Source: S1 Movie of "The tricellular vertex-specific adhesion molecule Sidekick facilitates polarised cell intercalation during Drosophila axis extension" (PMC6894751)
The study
The authors ask whether Sidekick, an adhesion protein found where three cells meet at the level of adherens junctions, has a role in tissue remodelling in the Drosophila embryo during germband extension. They film wild-type and sidekick null embryos, track the cells, and measure cell shape, neighbour exchange and tissue deformation.

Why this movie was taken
It is the example tracked wild-type embryo (embryo 2), with no Sidekick mutation. The embryo is seen from its ventral side on a spinning disc confocal (40x). Grey is ubi-DE-Cad-GFP (E-cadherin), marking apical cell outlines, in an apical layer following the embryo's curvature. Purple dots are centroids of tracked neurectoderm cells chosen for analysis; head, mesoderm, mesectoderm, non-neural ectoderm and amnioserosa cells are excluded. Single panel; frames every 30 s, with the printed clock running from 0 to 30 min, where 0 is the authors' defined start of germband extension. Axis numbers are probably µm, but no unit is printed. The black cut-out areas are not explained.

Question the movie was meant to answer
How do the shapes, positions and neighbours of the ventral ectoderm cells change over these 30 min in a normal embryo?

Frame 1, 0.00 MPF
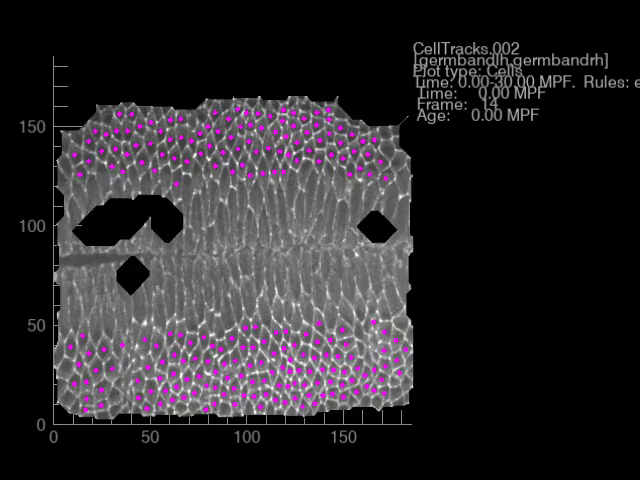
This is the ventral ectoderm of a *Drosophila* gastrula, an epithelial sheet held together by E-cadherin at its apical junctions. In germband extension this tissue narrows dorsoventrally and lengthens along the head–tail axis. Other work shows that planar-polarised myosin II shortens junctions between anterior and posterior neighbours and new contacts then grow along the head–tail axis, while the invaginating posterior midgut pulls on the tissue and stretches cells (PMC4636290). Neighbours can exchange only if vertices where cells meet are remodelled without losing adhesion, and Sidekick is concentrated at these tricellular vertices (PMC7479261). This wild-type embryo shows the normal sequence against which the null mutant can be compared.

At time zero, mesoderm internalisation appears nearly complete: the two sides meet along a ventral midline seam, with a dark slit, probably unclosed furrow, remaining at one end. Cells flanking the seam are drawn out toward it, with fainter E-cadherin outlines. They carry no centroids, so they are probably mesectoderm and the last lateral mesoderm, stretched by the inward pull. The pull reaches the tracked neurectoderm too: cells near its ventral margin are about 1.8 times longer dorsoventrally than along the axis, falling to about 1.2–1.4 at the lateral edge. A ventral-to-dorsal gradient of this kind is what mesoderm pull produces in other embryos (PMC11081494). A single frame cannot show whether neighbour exchange has begun.

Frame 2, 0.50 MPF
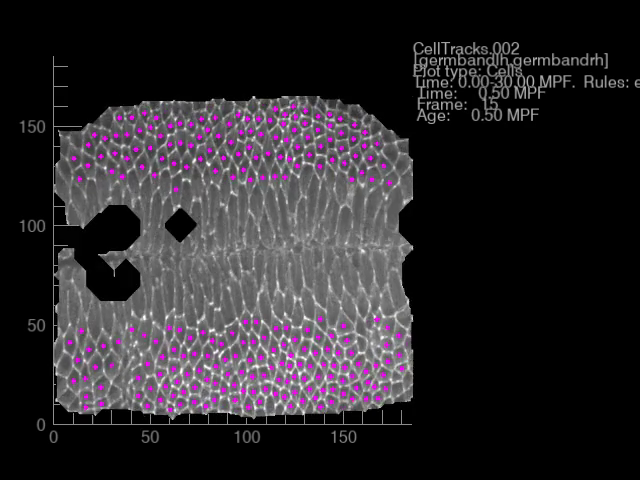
Both flanks of the ectoderm are still moving ventrally as the furrow finishes closing. The innermost tracked neurectoderm rows on each side each shift about 2–3 axis units toward the midline in 30 s, so the untracked strip between them narrows by roughly 5 units. Its stretched cells are either sinking in at the seam or beginning to shorten, and this interval cannot separate the two. Mesoderm internalisation is probably still pulling on the sheet. E-cadherin puncta now line the seam more distinctly, consistent with the two sides meeting, although cut-outs hide much of the former slit.

Along the head–tail axis, tracked cells at one end move outward by only about 1 unit while those elsewhere barely move, a hint of early lengthening. Neurectoderm cells otherwise largely keep their arrangement, with no clear neighbour exchange, so this first movement looks mainly like tissue flow. More centroids appear at the lateral edge, probably because ventral flow carries cells into view.

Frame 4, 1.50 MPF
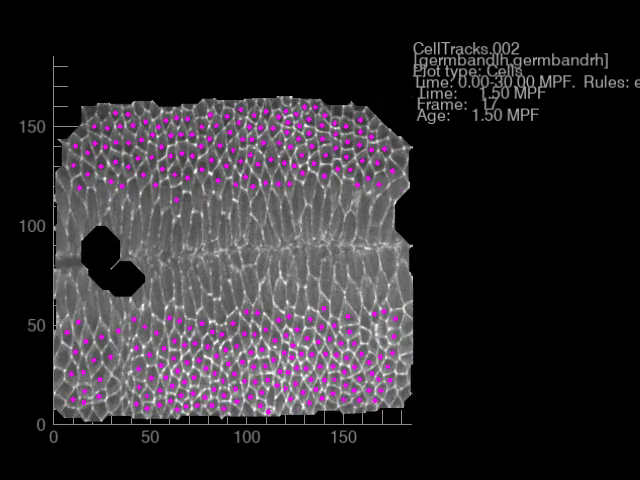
The ectoderm keeps converging on the ventral midline while starting to lengthen more measurably. The innermost tracked neurectoderm cells advance another 4–5 axis units per side over this minute, roughly as fast as before, so the inward pull from the mesoderm is probably still acting. Between them the stretched, probably mesectodermal cells look shorter from midline to flank, and small E-cadherin-outlined apices are now legible along part of the seam. This favours shortening of these cells as they meet their opposite neighbours, though some tissue could still be sinking there; the seam remains a dark slit at one end.

Along the head–tail axis, tracked cells move about 1 unit outward at one end, hardly at all in between, and about 3 units outward at the other. This divergence, roughly 2% in a minute, strengthens the earlier hint of lengthening. Neurectoderm cells still lie drawn out toward the midline and followed groups keep their arrangement, with no clear neighbour exchange. The change is too small to tell how much of the lengthening comes from cell-shape change and how much from cells beginning to slide past one another.

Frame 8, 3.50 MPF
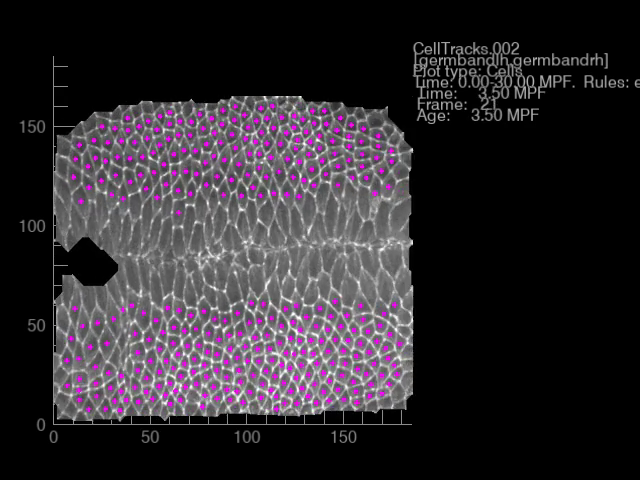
Extension is now speeding up as the ventral closure movement winds down. Neurectoderm cells beside the midline still advance about 5–6 axis units per side in two minutes, slower per minute than before, as expected if pull from the internalised mesoderm is fading.

Along the head–tail axis the flow is graded: cells at one end move 0–1 units outward, those near the middle about 2, and those toward the other end 6–9. This lengthens the tissue by about 3% per minute, concentrated toward the fast end. That end is probably posterior, where the invaginating midgut would pull.

The stretched cells flanking the seam become shorter and broader, with sharper E-cadherin outlines, and a mesh of small junctions now links the two sides. This supports their relaxing and sealing the midline rather than mainly sinking in; cut-outs hide whether the slit has closed.

The neurectoderm is released as well. Its cells shorten dorsoventrally by about 2% per minute and widen along the axis, and the tracked tissue itself begins to narrow, by about 4% per minute. Shape recovery supplies only about half of the lengthening, so the rest probably comes from cells starting to slide between one another, although few contacts have yet been lost outright.

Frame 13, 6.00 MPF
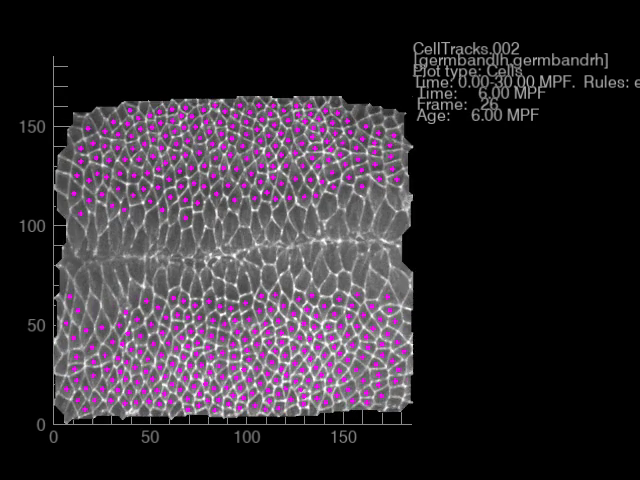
The neurectoderm now narrows as it lengthens, while movement of its margins toward the midline fades except at the slow-moving end. Over 2.5 minutes, cells at the inner margin advance about 6–7 axis units per side at that end, where the furrow closed last, but only 3–5 at mid-length and 1–4 toward the other end. The formerly hidden midline there now shows a faint but continuous seam with no open slit, so mesoderm internalisation is probably essentially complete along the visible midline.

Cells at the slow end barely move along the axis, those at mid-length move 3–7 units, and those toward the fast end 11–14. The tissue lengthens about 4% per minute, most steeply toward the fast end. There the probable mesectoderm cells have become broad polygons, while at the slow end they remain narrow and drawn toward the seam. Their relaxation therefore probably follows the order of closure, although axial pull from the posterior midgut could also widen them.

Within the tracked neurectoderm, width falls about 5% per minute, the cells themselves shortening dorsoventrally by about 3%. Roughly half of the axial gain comes from cells changing shape, most strongly toward the fast end. The remainder implies rearrangement: a few contacts between head–tail neighbours have already shrunk to points where four cells meet, the first half of a neighbour exchange.

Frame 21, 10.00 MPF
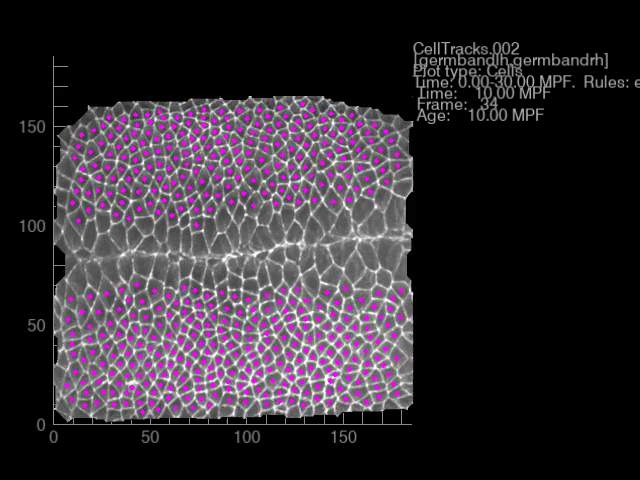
The ectoderm now extends along nearly its whole visible length, though still unevenly, and it does so by convergent extension. Over four minutes, tracked cells at the extreme slow end drift outward by about 1 axis unit; margin cells at mid-length move about 9 the other way and those toward the fast end about 17–19. The slow half lengthens by roughly 3% per minute and the fast half by about 5%, so the stretch has spread but keeps its gradient, as expected for a pull from the posterior (PMC4636290). The neurectoderm narrows by about 4% per minute at the same time, while its margins approach the midline by 2–6 units per side.

At the slow end, the probable mesectoderm and adjacent neurectoderm cells have shortened and broadened, and the mid-length mesh has tightened into a more continuous, E-cadherin-rich seam. This supports relaxation following closure, probably combined with axial stretching.

Neighbour exchange is now under way. Many head–tail neighbours lose contact as their shared junction shrinks to a point, and in a few sets of four cells the dorsal and ventral neighbours then touch, completing the exchange. Cell-shape change supplies about half of the lengthening overall, more toward the fast end and only about a third in the slow half.

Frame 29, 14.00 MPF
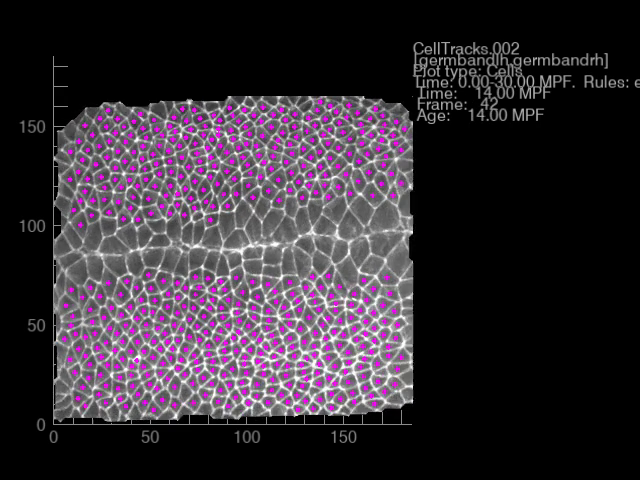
Neighbour exchange is now the main source of extension in the ectoderm. Over four minutes, neurectoderm margin cells near the slow end shift about 3–4 units toward the fast end, those near mid-length 9–10, and those farther along 18–19, so the tissue lengthens by roughly 3.5% per minute and narrows by about the same. Its cells supply only about a third of that lengthening; they have gone from drawn-out to about as long as wide. In many sets of four, cells that lay in line along the axis part while the cells dorsal and ventral to them meet. The lost contacts are mostly between head–tail neighbours, as polarised junction shortening would produce.

Elsewhere junctions collapse together: around 12–13 min about seven neurectoderm cells come to meet at one E-cadherin-rich, star-like vertex, a rosette.

The untracked midline strip narrows about 6–7 units at the slow end but only 3–5 elsewhere, as the seam drifts toward one side. The probable mesectoderm cells become shorter and more brick-like at mid-length. Toward the fast end they are large polygons, whose midline contacts change from a nearly straight seam to a shallow zigzag, suggesting that ordinary junctions are replacing the closure line. Their rounding fits continued relaxation plus axial stretch.

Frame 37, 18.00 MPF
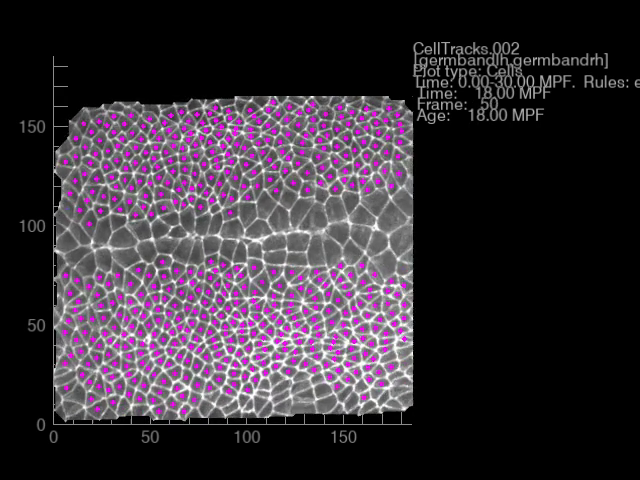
Axial lengthening of the ectoderm continues but is easing. Over four minutes, inner-margin neurectoderm cells move about 5–6 axis units toward the fast end at the slow end, 9–11 near mid-length and 17–19 farther along, so the tissue lengthens by roughly 2.5–3% per minute. Since slow-end cells now move the same way, part of this is whole-sheet drift.

The neurectoderm narrows by 2–3% per minute, yet its cells hardly change shape, so nearly all of this convergent extension now comes from cells changing places. Exchanges finish in both flanks, the new contacts mostly joining dorsal and ventral neighbours. Multicellular, rosette-like vertices are also common; the star-like one keeps the same cells around it throughout and does not resolve.

The sheet also shifts several units toward one flank, and the probable mesectoderm strip narrows by only about 2–3 units. At mid-length its brick-like cells lengthen along the axis, consistent with axial stretch.

On the opposite flank, larger, elongated, untracked cells emerge beside the compact neurectoderm, probably non-neural ectoderm brought into view as the neurectoderm converges or the embryo rolls slightly, as described in similar movies (PMC11165716).

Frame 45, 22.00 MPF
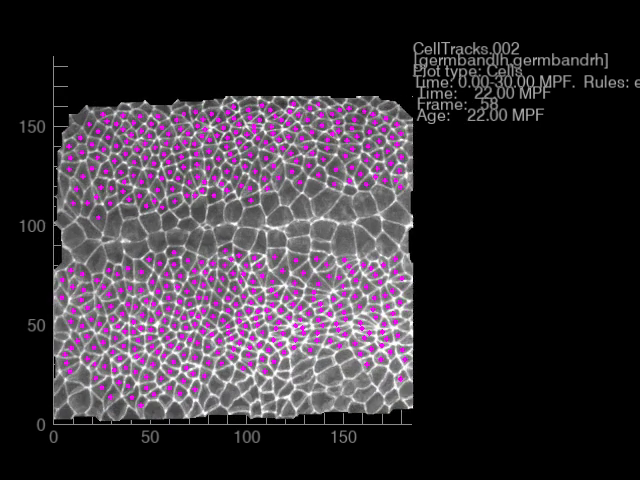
Axial extension of the ectoderm slows a little more, still by neighbour exchange. Inner-margin neurectoderm cells move about 5 axis units at the slow end, 8–9 near mid-length and 15–16 toward the fast end, so the tissue lengthens by roughly 2–2.5% per minute. The sheet drifts several more units toward one flank, but the probable mesectoderm strip barely narrows, so its relaxation across the midline is probably nearly over.

The neurectoderm keeps narrowing by about 2–2.5% per minute. On the flank opposite the drift, its outer tracked cells advance about 11 units while its ventral margin moves about 5. Cell shapes stay almost constant, so cells must be interleaving. Some rosette-like contacts come apart: in one, head–tail neighbours separate and the cells dorsal and ventral to them gain a lengthening contact. The star-like vertex, with small wedge-shaped cells fanning around it, persists.

Division begins among the large lateral cells, probably non-neural ectoderm. One rounds up at about 20 min, elongates, and by 21.5–22 min is split by a new E-cadherin-outlined boundary into two smaller cells, while a neighbour also breaks into small outlines. Other cells nearby are broad and rounded, probably preparing to divide.

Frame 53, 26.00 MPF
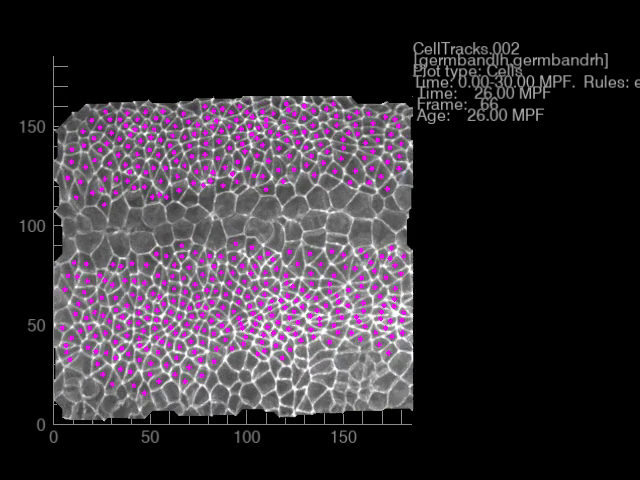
Axial extension of the ectoderm is slowing. Over these four minutes, inner-margin neurectoderm cells move about 2–3 axis units at the slow end, 6 near mid-length and 8–9 toward the fast end, so lengthening drops to roughly 1.5% per minute, about two-thirds of the previous rate. Convergence also weakens: on the flank opposite the drift, the outer neurectoderm advances about 5–7 units and its ventral margin 3–4, while the probable mesectoderm strip shows no consistent narrowing. Neurectoderm cells on average keep their shape, so what extension remains comes from neighbour exchange, which still completes in some places.

One star-like vertex, with wedge-shaped neurectoderm cells radiating from it, persists throughout with the same cells around it. It is either a very slowly resolving rosette or a stable arrangement.

Division spreads outside the neurectoderm. In other work the mesectoderm and non-neural ectoderm are the first domains to divide here (PMC11165716). A large lateral cell near the slow end rounds, elongates at about 23.5–24 min, and is partitioned in two by about 25 min. Where the first lateral cells divided, clusters of small outlined cells grow more numerous. A midline cell, probably mesectoderm, rounds up and by 26 min is elongating, pressing a neighbour into a crescent.

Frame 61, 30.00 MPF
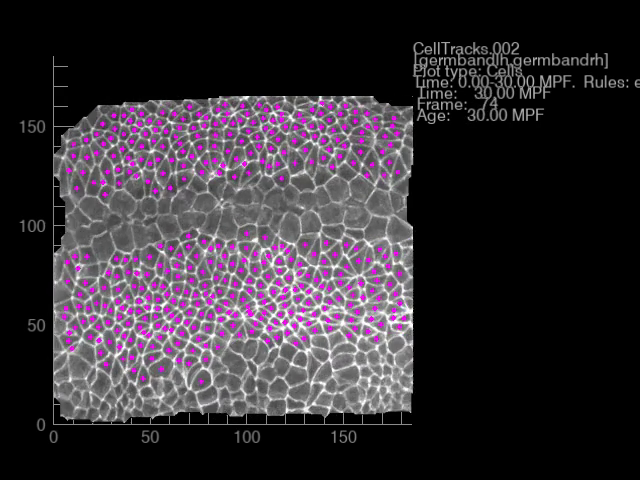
The germband is still extending at its reduced pace of roughly 1.5% per minute, with the stretch now concentrated at mid-length. Inner-margin neurectoderm cells move only about 1–2 axis units along the axis at the slow end, but about 6 near mid-length and 8–9 farther toward the fast end; both end regions are now largely carried along with little stretch of their own. Both midline margins drift together by about 3–5 units, while the opposite flank's outer neurectoderm advances about 7 over the slow and middle regions, so slight convergence remains within the neurectoderm. Its cells do not elongate along the axis on average, so this remaining convergent extension comes from cells exchanging places, and a few new dorsoventral contacts still appear.

Division now dominates change outside the neurectoderm. The elongating midline cell pinches at about 26.5–27 min, and a new boundary separates two daughters lying along the head–tail axis by about 28 min, the orientation usual for mesectoderm in other work (PMC11165716); its neighbour's crescent then fills out. Where large lateral cells had rounded, crowds of small E-cadherin-outlined cells now lie at both ends, as expected after successive divisions.

The star-like neurectoderm vertex still persists, about 17 minutes after it formed, with no resolution into new contacts.

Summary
The ectoderm is an E-cadherin-linked sheet that must remodel its junctions without tearing. In other work, polarised myosin and posterior midgut pull drive its extension. Here, mesoderm internalisation appeared nearly complete at 0 min, and cells flanking the seam, probably mesectoderm, were stretched toward it, as were neurectoderm cells near them. Until about 6 min both neurectoderm flanks moved ventrally, while axial lengthening rose from about 1.5–2% to 4% per minute, steepest toward one end, probably posterior. From about 2 min the neurectoderm itself also narrowed, by 4–5% per minute at its peak. Its cells relaxed from about 1.5 times longer dorsoventrally to as long as wide by 14 min, which supplied about half of the lengthening up to 10 min and a third from 10 to 14 min. Thereafter cell shapes changed little and neighbour exchange supplied nearly all of it. Lengthening eased to about 2.5–3% per minute at 14–18 min, 2–2.5% at 18–22 min and 1.5% after 22 min. The untracked midline strip narrowed from about 75–80 axis units to about 35–50 by 10 min, and changed little after 18 min. Lateral cells began dividing by about 21–22 min and a probable mesectoderm cell divided at about 27–28 min.

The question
The movie answers it well. Shape: midline and neurectoderm cells relax from dorsoventrally stretched to broad between 0 and 14 min. Position: cells separate along the head–tail axis and converge dorsoventrally while staying in a coherent sheet. Neighbours: contacts between head–tail neighbours shrink from about 4–6 min and dorsoventral neighbours meet, with few exchanges complete by 10 min and many from 10 to 26 min. In roughly a hundred candidate sets of four cells, about four in five of the contacts lost joined head–tail neighbours and about four in five of those gained joined dorsoventral ones. Between 6 and 30 min followed neurectoderm became about 1.7 times longer while its cells became only 1.13 times longer. Individual exchanges at the most crowded vertices remain uncertain at this resolution. With no mutant here, the movie cannot show what Sidekick does; it only provides the normal reference.

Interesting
1. Midline cells relaxed later at the end where the furrow closed last (6–10 min). They may recoil passively once mesodermal pull fades, although midgut pull could also widen them. The order is moderately certain, the cause is not. Laser cuts across the strip, and mutants separately blocking mesoderm or posterior midgut invagination, could separate these.

2. A star-like neurectoderm vertex formed at about 12–13 min, from about seven cells, and kept the same cells around it to 30 min, while other rosette-like contacts resolved. It could be a stalled rosette or a stable arrangement. Its persistence is fairly certain, its nature is not. Faster, higher-magnification imaging with myosin and Sidekick markers would show what holds it.

3. Lateral cells divided from about 21 min as extension slowed, and a midline cell by 28 min. Elsewhere the first mesectoderm division comes about 35 min after extension starts, and dividing non-neural ectoderm enlarges and compresses the neighbouring neurectoderm (PMC11165716); temperature or the choice of time zero could explain the difference in timing. Whether division slows extension here is a guess, since the slowing began before it. Histone imaging would time the mitoses, and *string* mutants, which should lack these divisions, would test the link.

